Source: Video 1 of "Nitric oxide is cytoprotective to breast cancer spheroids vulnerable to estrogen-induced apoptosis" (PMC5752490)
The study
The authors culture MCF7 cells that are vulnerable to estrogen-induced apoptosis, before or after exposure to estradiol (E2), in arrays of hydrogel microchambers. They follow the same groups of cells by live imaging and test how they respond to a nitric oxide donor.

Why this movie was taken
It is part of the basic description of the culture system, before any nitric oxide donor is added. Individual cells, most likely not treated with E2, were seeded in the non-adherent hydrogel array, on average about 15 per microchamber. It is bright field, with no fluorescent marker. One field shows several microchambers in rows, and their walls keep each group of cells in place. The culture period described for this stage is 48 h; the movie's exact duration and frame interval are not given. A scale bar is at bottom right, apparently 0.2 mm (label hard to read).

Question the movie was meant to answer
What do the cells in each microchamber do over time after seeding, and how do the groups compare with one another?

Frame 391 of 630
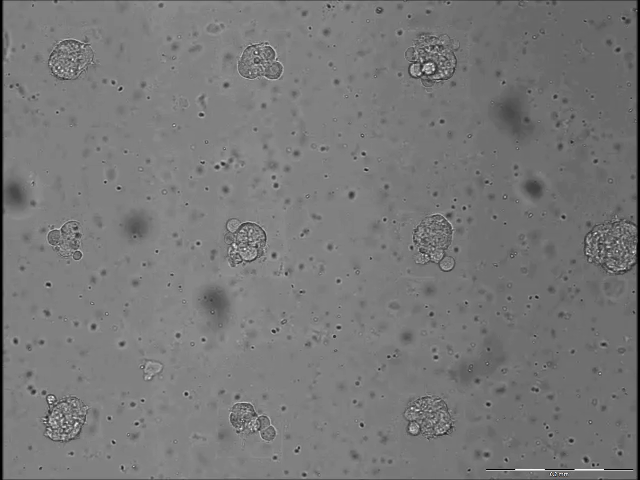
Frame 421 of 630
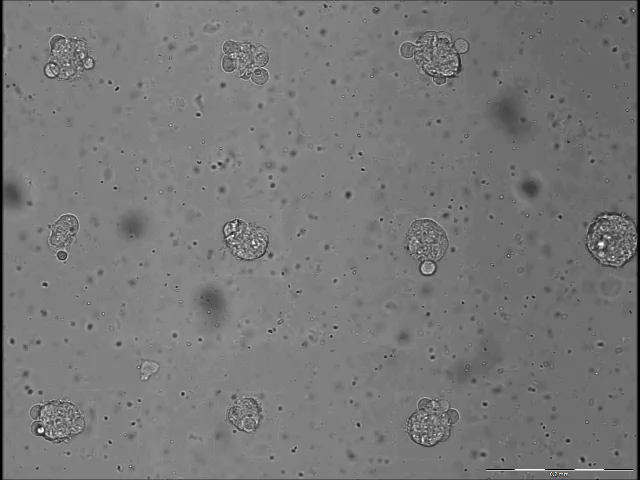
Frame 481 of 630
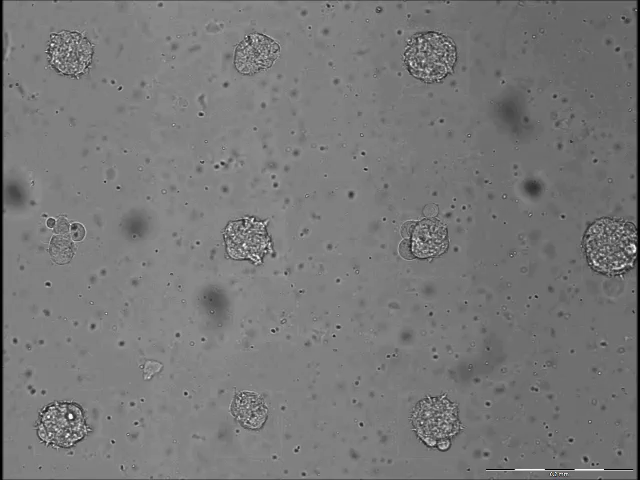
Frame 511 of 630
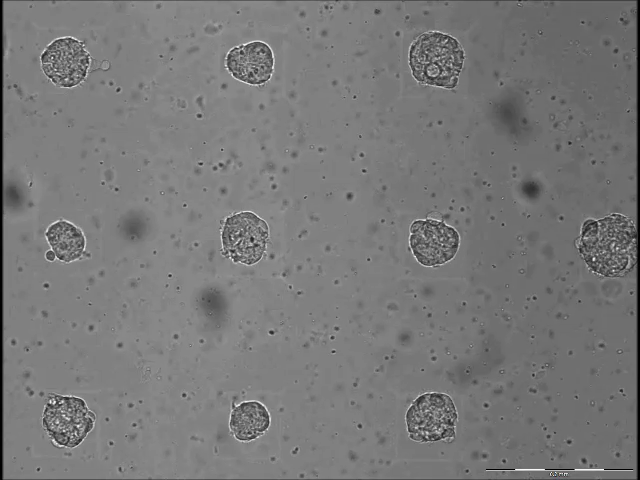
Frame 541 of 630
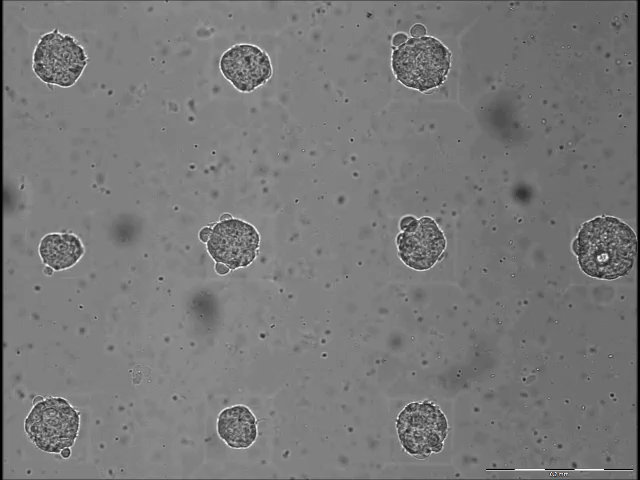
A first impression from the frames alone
Large pale bodies come and go at spheroid rims, with some wider than a seeded cell. Seen: smooth, granule-poor bodies, roughly 18 to 28 µm across in the notes, surround a group in one image and are absent in the next (central group at 463 versus 481 and 541 versus 571). Groups do this at different times. Known: ordinary blebs are usually smaller and short-lived. Inference: candidates are giant blebs, swollen surface cells, mitotic cells, or loosened cells that are recaptured. The poor granule content argues against simply displaced normal cells. If they are giant blebs, cortex-membrane attachment at the spheroid surface would be unusually weak, and this may be a normal feature of suspended MCF7 groups.

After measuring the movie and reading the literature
Large pale bodies bulge from cell-ball rims
In one movie of breast cancer cell balls, smooth round bodies wider than a freshly seeded cell sit on the rim in 48 of 90 views scored by eye and differ from one still to the next, but the stills cannot tell rounded or dividing cells from swollen cells or giant blebs.

What would decide this question, a nuclear or membrane marker and images every few seconds or minutes, does not exist in this movie. The 630-frame file holds only 21 stills, each shown for 30 frames, probably hours apart. No single body can be followed, and no retraction or reinsertion is seen.

What is seen, in one movie and nine groups: smooth rounded bodies on the rim in 48 of 90 group-images from image 12 on, by one unblinded eye count. A group that has one lacks any in the next still in 16 of 43 cases; a group without one gains one in 17 of 38. The central group's changes at 463 to 481 and 541 to 571 are real. Bodies also occur before 391. The automatic outline measure instead shows steady smoothing, though its masks are poor.

All 21 fits that I accepted, of 49 tried, are wider than the seeded median of about 14 um; they span 17-25 um. The sample was chosen by eye because the bodies stood out, and the first reader's 28 um is not supported. Twenty-three of 25 bodies are smoother than the lower quartile of the spheroid interior, but 0 of 25 are as empty as background, and 22 of 25 are darker than their surroundings' median. They are low in texture, not devoid of it. Defocus does not explain this through image 17; after that it might.

The cause is inferred. Whole cells that have rounded, divided or come loose fit the residual texture, the equal touching pair, and groups that bead apart and re-merge. I put this at about half. Swollen cells or giant blebs, about a third, fit the large volume and the paper's Fig 4, where pale rim bodies on one spheroid lack evident TMRM and Annexin V signal, and on another lack caspase signal. Those are two small panels, and thin cells may be too dim. Size also speaks against simple mitosis: 9 of 21 fits exceed 20.4 um, unless cells have grown.

By eye, the E2-treated movie has a few pale rings among dark cells and debris; nothing was measured there. The paper's formation panels in Fig 2A show no obvious free body on non-treated spheroids, and the text read does not mention them. The nearest opened paper, PMC5438690, already shows round dividing cells at spheroid rims. What remains new is a modest description in untreated MCF7 spheroids. Weak cortex attachment is untested.

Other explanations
1. Swollen (water-filled) cells or giant blebs, about 35%. For: low texture; 20 um is about 4 pL, over twice the mean seeded cell; Fig 4A bodies (2 in 1 spheroid) without evident TMRM or Annexin V, Fig 4E rim bodies (1 spheroid) without caspase signal. Against: 0 of 25 empty of texture; a bleb larger than its parent cell needs water entry; identity and retraction never seen. Weak cortex-membrane attachment: untested.
2. Dying or lysed ghosts, about 10%. For: very pale ring, right-of-centre group, images 12-13 (texture 10.6 and 6.4), and pale debris by the top-left group in image 18. Against: little debris, low apoptosis in non-treated spheroids (paper), and a different look in the E2 movie.
3. Rotation, defocus or codec, about 5% as main cause: rotation can hide bodies and surely explains some disappearances; defocus is excluded for images 1-17 only.

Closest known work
Nearest opened: PMC5438690 (passages), time-lapse mitosis at spheroid periphery in TSA/pc, Hek293 and HeLa, where daughters move and can re-fuse into one large round cell. Same: transient round peripheral cells. Differs: other lines, nuclear markers. Left as new: only the description of large, low-texture rim bodies in untreated MCF7 spheroids, with size and still-to-still turnover.
PMC7432950 (passages): MCF7 spheroid development by SEM/TEM, peripheral cells with dilated RER; fixed samples.
Abstract only: PMC12784968 (blebbing in KRAS G12V endothelial spheroids), PMC3217904 (non-lethal oncotic pores), PMC12609690 (MCF7 hydrogel array, size and morphology).
The 8 searches gave no report of these bodies; they match titles and abstracts only, so absence is weak.

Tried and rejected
Outline segmentation: the automatic protrusion fraction fell from 0.48 (image 13) to 0.14 (image 21) with lag-1 correlation 0.70, which speaks for steady smoothing and against abrupt coming and going; masks took in debris and areas were too large, so I give it little weight but do not count it as support. Circle fits of 28-31 um and about 11-12 um on non-isolated bodies: misfits on overlay. Fast bleb dynamics: rejected, images are held 30 frames. Defocus as cause of smoothness: rejected for images 1-17 only. Synchrony: not significant, p=0.14.
Changed from my first version: swollen cells or blebs are no longer the leading reading, because 0 of 25 bodies are empty of texture.

